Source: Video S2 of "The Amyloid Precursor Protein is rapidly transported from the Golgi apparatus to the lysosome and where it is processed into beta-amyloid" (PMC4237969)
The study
The authors tag APP with photoactivatable GFP (paGFP), which is only weakly fluorescent until hit with 405 nm light, switch it on in small targets placed on the Golgi apparatus of live cells, and follow the green signal by confocal microscopy.

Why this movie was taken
It is a control for the targeting of the photoactivation. An SN56 cell (a cholinergic cell line) expresses GalT-CFP (blue, Golgi apparatus), LAMP1-mRFP (red, lysosomes) and βAPP-paGFP (green once activated; the C-terminal 112 amino acids of APP). It was treated with nocodazole, intended to block exit from the Golgi, for 5 min before imaging. Yellow circles in the opening frame mark the photoactivation sites. Irradiation alternates with imaging, about every 30 s, for about 15 min, while the word 'Photoactivating' is shown. Single panel; scale bar 5 µm; the clock reads about 14 min 20 s in the last frame.

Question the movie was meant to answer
Where in the cell does green signal appear during irradiation of the targets, and does its distribution change over time under this treatment?

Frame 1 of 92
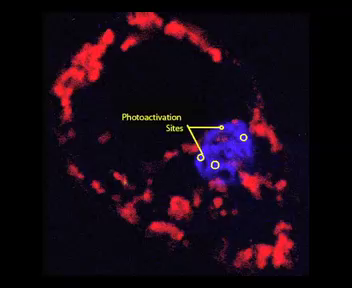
This SN56 cell keeps its Golgi as one compact body (GalT-CFP) beside a large unlabelled region that is probably the nucleus. LAMP1-mRFP lysosomes occupy the surrounding cytoplasm, many clustered at the cell's edge and some touching the Golgi. APP normally matures through the Golgi and leaves the trans-Golgi network in membrane carriers, bound for the cell surface, endosomes or, by a route that needs the adaptor AP-3, directly for lysosomes (PMC5077117). The βAPP construct keeps APP's membrane anchor and its cytosolic tail with its sorting signals.

Activating paGFP at four small sites on the Golgi will mark the βAPP located there. Since βAPP is a membrane protein, it could spread through connected Golgi membranes without leaving the organelle. Nocodazole depolymerises microtubules, the tracks for many carriers, so it should hinder delivery more than carrier budding. If targeting is clean and export is blocked, the signal should stay with GalT; early signal on lysosomes could mean off-target activation or residual transport.

At this point no clear activated βAPP is visible in the Golgi, as expected for unconverted paGFP. The Golgi is still compact after about 5 min of drug. In NRK cells nocodazole fragments the trans-Golgi network within minutes (PMC4061085), whereas a 3 h treatment is used to turn the whole Golgi into ministacks in HeLa cells (PMC12237403), so compactness does not show whether microtubules are gone. Lysosomes overlap the Golgi at its lower edge, where the two will be hard to separate.

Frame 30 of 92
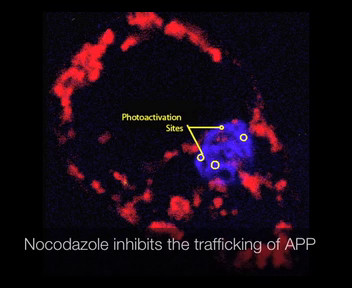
The cell shows no biological change here: every LAMP1 lysosome and every fold of the GalT-labelled Golgi keeps exactly the same outline, down to the smallest lysosomes below the Golgi. Even without microtubule transport, lysosomes usually jiggle, so this is almost certainly the opening image held under the title. The stillness is therefore no evidence that nocodazole has stopped movement, and the title states the authors' conclusion before any activated βAPP can be followed. The lysosomes at the cell's lower edge look dim only because the caption covers them.

One baseline detail matters for later: a lysosome far from the Golgi, on the opposite side of the cell, already carries a tiny speck where green signal overlaps LAMP1. It could be autofluorescent lysosomal material, noise or a trace of already activated paGFP. Only lysosomal signal that rises above this starting level would suggest βAPP delivery or off-target activation.

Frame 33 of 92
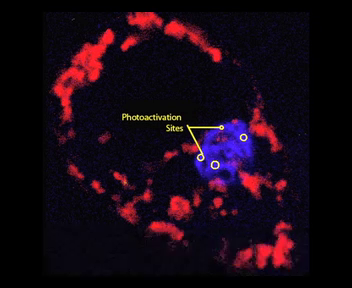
The cell still shows no biological change: the Golgi and all the lysosomes that were visible before keep the same outlines, and no activated βAPP has appeared at the four Golgi targets, so this is still the held opening image. The lysosomes at the cell's lower edge have not gained LAMP1; they are bright again only because the caption has faded, which confirms that their earlier dimness was not biological.

The uncovered region completes the baseline. A large cluster of LAMP1 lysosomes lies at the cell's edge, well away from the GalT-labelled Golgi, and carries no obvious green signal. Because these lysosomes do not overlap the Golgi in this optical section, they will give a cleaner test of βAPP delivery than those touching it. The tiny green-overlapping speck on the distant lysosome is unchanged, as expected in a repeated image, so its persistence does not help identify it.

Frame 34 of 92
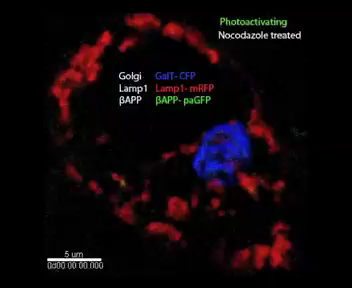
The time-lapse starts here, with the clock at zero, and the cell has not yet responded to irradiation. The GalT-labelled Golgi is still one compact, folded body, and no activated βAPP is distinguishable in it, including where the four targets were marked. The "Photoactivating" label therefore announces the irradiation protocol and is not evidence that paGFP has been converted. This frame is the zero against which any later signal in the Golgi should be judged.

The lysosomes keep the arrangement of the opening image, so that still was probably taken at or very near this time point. Their weaker LAMP1 signal comes with a darker background everywhere, which fits a change in display rather than loss of LAMP1.

The green-overlapping speck on the distant lysosome is already present at time zero. It is therefore unlikely to be βAPP exported from the Golgi during this recording. A larger lysosome beside the lower end of the Golgi has a faint orange tinge, too weak to interpret, but it should be counted as baseline. The lysosome that touches the Golgi's lower edge has no such tinge, so a later colour change there would be new.

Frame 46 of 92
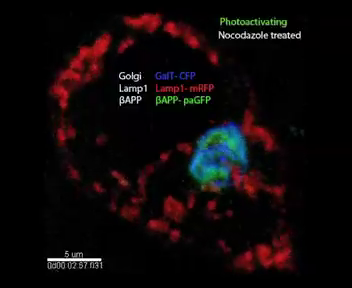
The Golgi now holds activated βAPP, which spreads through most of its membranes within 3 min while little appears elsewhere. One irradiation interval is enough for a visible pool: within 30 s βAPP-paGFP appears as patches in the upper and lower Golgi and along its side, then rises in progressively smaller steps. These first patches match the pattern of the four marks, but displaced together by about 0.9 µm toward the Golgi's lower edge, so the drawn circles give only approximate activation sites. By about 3 min βAPP fills most of the GalT-labelled body, with the centre still weaker. Repeated activation plus diffusion through connected cisternae probably explains this; light reaching beyond the targets could contribute.

The strongest upper signal relative to GalT lies in a GalT-poor pocket that already held faint LAMP1, so it may be trans-Golgi or closely packed endolysosomal membrane.

The lysosome touching the Golgi's lower edge turns orange from about 1.5 min. That could be βAPP delivery, direct activation or overlapping Golgi signal. The distant lysosomes gain no obvious βAPP, yet several shift or change shape, so nocodazole has not frozen them. The Golgi remains compact.

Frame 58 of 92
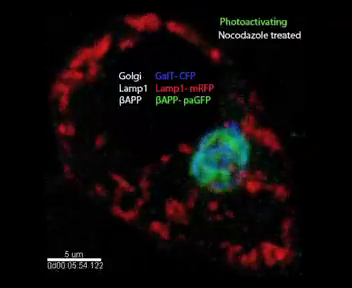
The Golgi approaches a full load of activated βAPP between about 3 and 6 min. Its average βAPP-paGFP signal rises only about 15% more, nearly all of it by 5 min, so new conversion is beginning to be matched by bleaching and loss. GalT-CFP falls by about as much, probably through bleaching, so the growing βAPP-to-GalT ratio overstates the gain. The centre gains proportionally more than the outer Golgi and closes most of its gap, as expected if βAPP mixes through connected membranes, although dimmer pockets remain.

The LAMP1 membrane at the Golgi's lower edge turns from orange to yellow-green, then becomes hard to separate from the Golgi. Its overlap is therefore weak evidence for delivery. More distant lysosomes still gain no clear βAPP, and the baseline green-overlapping speck fades, arguing against progressive accumulation there.

A very faint haze rises through the LAMP1-poor cytoplasm, roughly doubling above its starting level by 6 min, while the presumed nucleus stays dark. It is therefore a cell signal and not general background: exported βAPP, βAPP activated outside the Golgi, or light-induced autofluorescence are all possible.

Lysosomes still rearrange: a group far from the Golgi opens into a ring by about 4.5 min. Local movement persists, so retention in the Golgi cannot be attributed to a frozen cytoplasm.

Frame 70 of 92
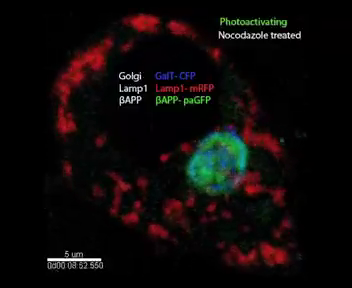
The Golgi stops gaining activated βAPP from about 6 to 9 min: its average βAPP-paGFP signal stays level. GalT-CFP loses about another sixth, so the Golgi looks richer in βAPP mainly because its reference marker is fading. New conversion is probably balanced by bleaching and loss. Within this steady pool βAPP is still redistributed, as separate patches in the lower-left Golgi merge into a more even signal. βAPP is strongest in an outer band and lower-left patch, whereas GalT marks the thin outer edge and several central patches, which suggests that the two proteins favour partly different Golgi membranes.

The cytoplasmic haze keeps climbing steadily and now occupies most of the LAMP1-poor cytoplasm, slightly stronger near the Golgi, while the presumed nucleus right beside the Golgi stays dark. Glare from the Golgi would not respect that boundary. Slow export, activation in the ER or light-induced autofluorescence remain possible. The orange lysosome beside the Golgi does not gain βAPP, and distant lysosomes stay essentially free of it, so lysosomal delivery is not evident.

The distant lysosomal ring breaks into separate pieces, so local movement continues. The Golgi becomes slightly rounder but does not disperse.

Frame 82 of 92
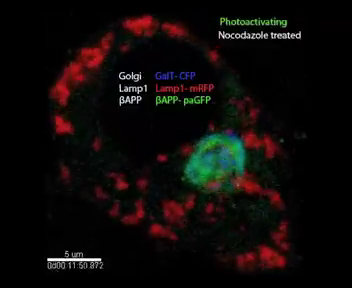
The Golgi's βAPP level stays on its plateau to almost 12 min, while signal outside it keeps growing. Average βAPP-paGFP in the Golgi has not changed since about 6 min, and GalT-CFP is down to roughly half its starting level, so pulses still convert βAPP only about as fast as it is bleached or lost. The centre now carries nearly as much βAPP as the rest, which argues against a region closed to exchange; βAPP still looks strongest in the outer band and lower left.

LAMP1 membrane appears at the Golgi's lower edge from about 10 min, where GalT had dominated, and stays red rather than turning yellow. A lysosome has probably slid against or under the Golgi without taking up much βAPP. Two lysosomes beside it draw into one elongated strand, through contact or possibly fusion, and peripheral clusters rearrange, so local motility persists.

The haze now fills the cytoplasm out to the cell's far side and spares the presumed nucleus, which fits βAPP in ER, small carriers or plasma membrane. It is still far dimmer than the Golgi, but covers a much larger area, so the loss it could represent is not necessarily small. Its colour is not purely that of paGFP, and some autofluorescence cannot be excluded. The Golgi's earlier rounding did not last; it is now more tapered, but still not dispersed.

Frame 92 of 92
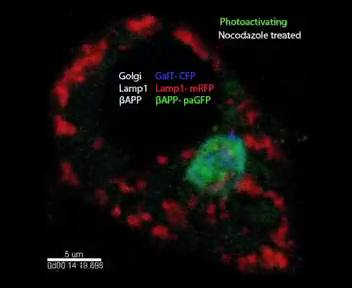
The Golgi remains by far the brightest βAPP pool after 14 min of irradiation and its average level is unchanged, but the retention is not absolute. The cytoplasmic haze has risen without pause since about 3 min and is now roughly a tenth as bright as the Golgi. Because it covers about ten times the area, the signal outside the Golgi is no longer a trivial share of the total in this plane. Slow export, activation of βAPP in the ER and light-induced autofluorescence remain open.

At 12:20 a compact βAPP-bright spot appears just above the Golgi, where a faint LAMP1 structure lay 30 s earlier, and LAMP1 still borders it. It stays nearly in place until 13:20, then dims. It may be βAPP in an endolysosome or in a carrier beside one that moved through the focal plane. However, the spot is also bright in the other two channels and ends almost grey, so an autofluorescent granule is as likely; its budding from the Golgi is not seen.

Other lysosomes gain no clear βAPP, so no lysosomal delivery is evident away from the Golgi. Peripheral lysosomes keep rearranging, one cluster stretching along the cell edge.

The Golgi has not dispersed after roughly 19 min of drug. Without an untreated cell, the retention cannot be credited to nocodazole from this movie alone.

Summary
APP passes through the Golgi and normally leaves in carriers, many of which travel along microtubules. Repeated 405 nm pulses on four Golgi sites marked the βAPP there, and mixing through connected membranes probably spread it. In this nocodazole-treated SN56 cell, no activated βAPP was distinguishable at time zero. It appeared within 30 s, filled most of the GalT-labelled Golgi except the weaker centre by about 3 min, and reached a plateau by 5 to 6 min, when the centre had nearly caught up. Later the Golgi looked richer in βAPP only because GalT-CFP faded to about half, probably by bleaching. A faint cytoplasmic haze rose steadily from about 3 min to the end and spared the presumed nucleus. A bright spot lay beside the Golgi from 12:20 to 13:20, then dimmed. LAMP1 lysosomes kept rearranging throughout but gained no clear, lasting βAPP away from the Golgi. The Golgi stayed compact.

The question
Green signal appears in the Golgi and its brightest pool stays there. It spreads from upper and lower patches through most of the organelle (frames 34 to 46), evens out by about 6 min (frame 58), and then holds level (frames 58 to 92). Distant lysosomes remain essentially free of it, so the movie supports Golgi-centred activation. Confinement is incomplete: the haze could be slow export, activation outside the Golgi or autofluorescence, and lysosomes touching the Golgi cannot be separated from it in one plane. In the paper's untreated cell (Video S1), LAMP1 membranes around the Golgi took up βAPP within about 5 min and went on gaining it, and no such haze developed. That contrast fits a block of lysosomal delivery by nocodazole, but it compares single cells with different lysosome density, and microtubule loss is not shown.

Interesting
First, βAPP and GalT overlap but do not match (frames 46, 70, 92). βAPP is strongest in an outer band and lower-left patch, while GalT marks the thin edge and central patches. In nocodazole-induced ministacks, Golgi enzymes sit in the cisternal interior and transport machinery at the rim (PMC6294550); whether that explains this larger pattern is a guess. Super-resolution imaging with cis- and trans-Golgi markers, plus FRAP, would test it.

Second, the haze climbs while the Golgi is on its plateau. A similar haze grows in the paper's cell treated with nocodazole plus cytochalasin (Video S6, APPsw) but not in the untreated cell, so it may depend on the drugs; expression level could also differ. It could be βAPP in ER, small carriers or plasma membrane, or light-induced autofluorescence, since the other channels rise a little too. I am fairly sure it is a real cell signal, less sure that it is all βAPP. An ER marker, irradiation beside the Golgi and a cell without paGFP would separate these.

Third, lysosomes keep moving and the Golgi stays compact after about 19 min of drug. Some microtubules may survive, or actin or diffusion may move the lysosomes. Lysosomes looked steadier in the nocodazole plus cytochalasin cell, which fits a role for actin, but the cells differ. The motion is certain, its cause a guess. Live tubulin imaging and longer treatment would test it.

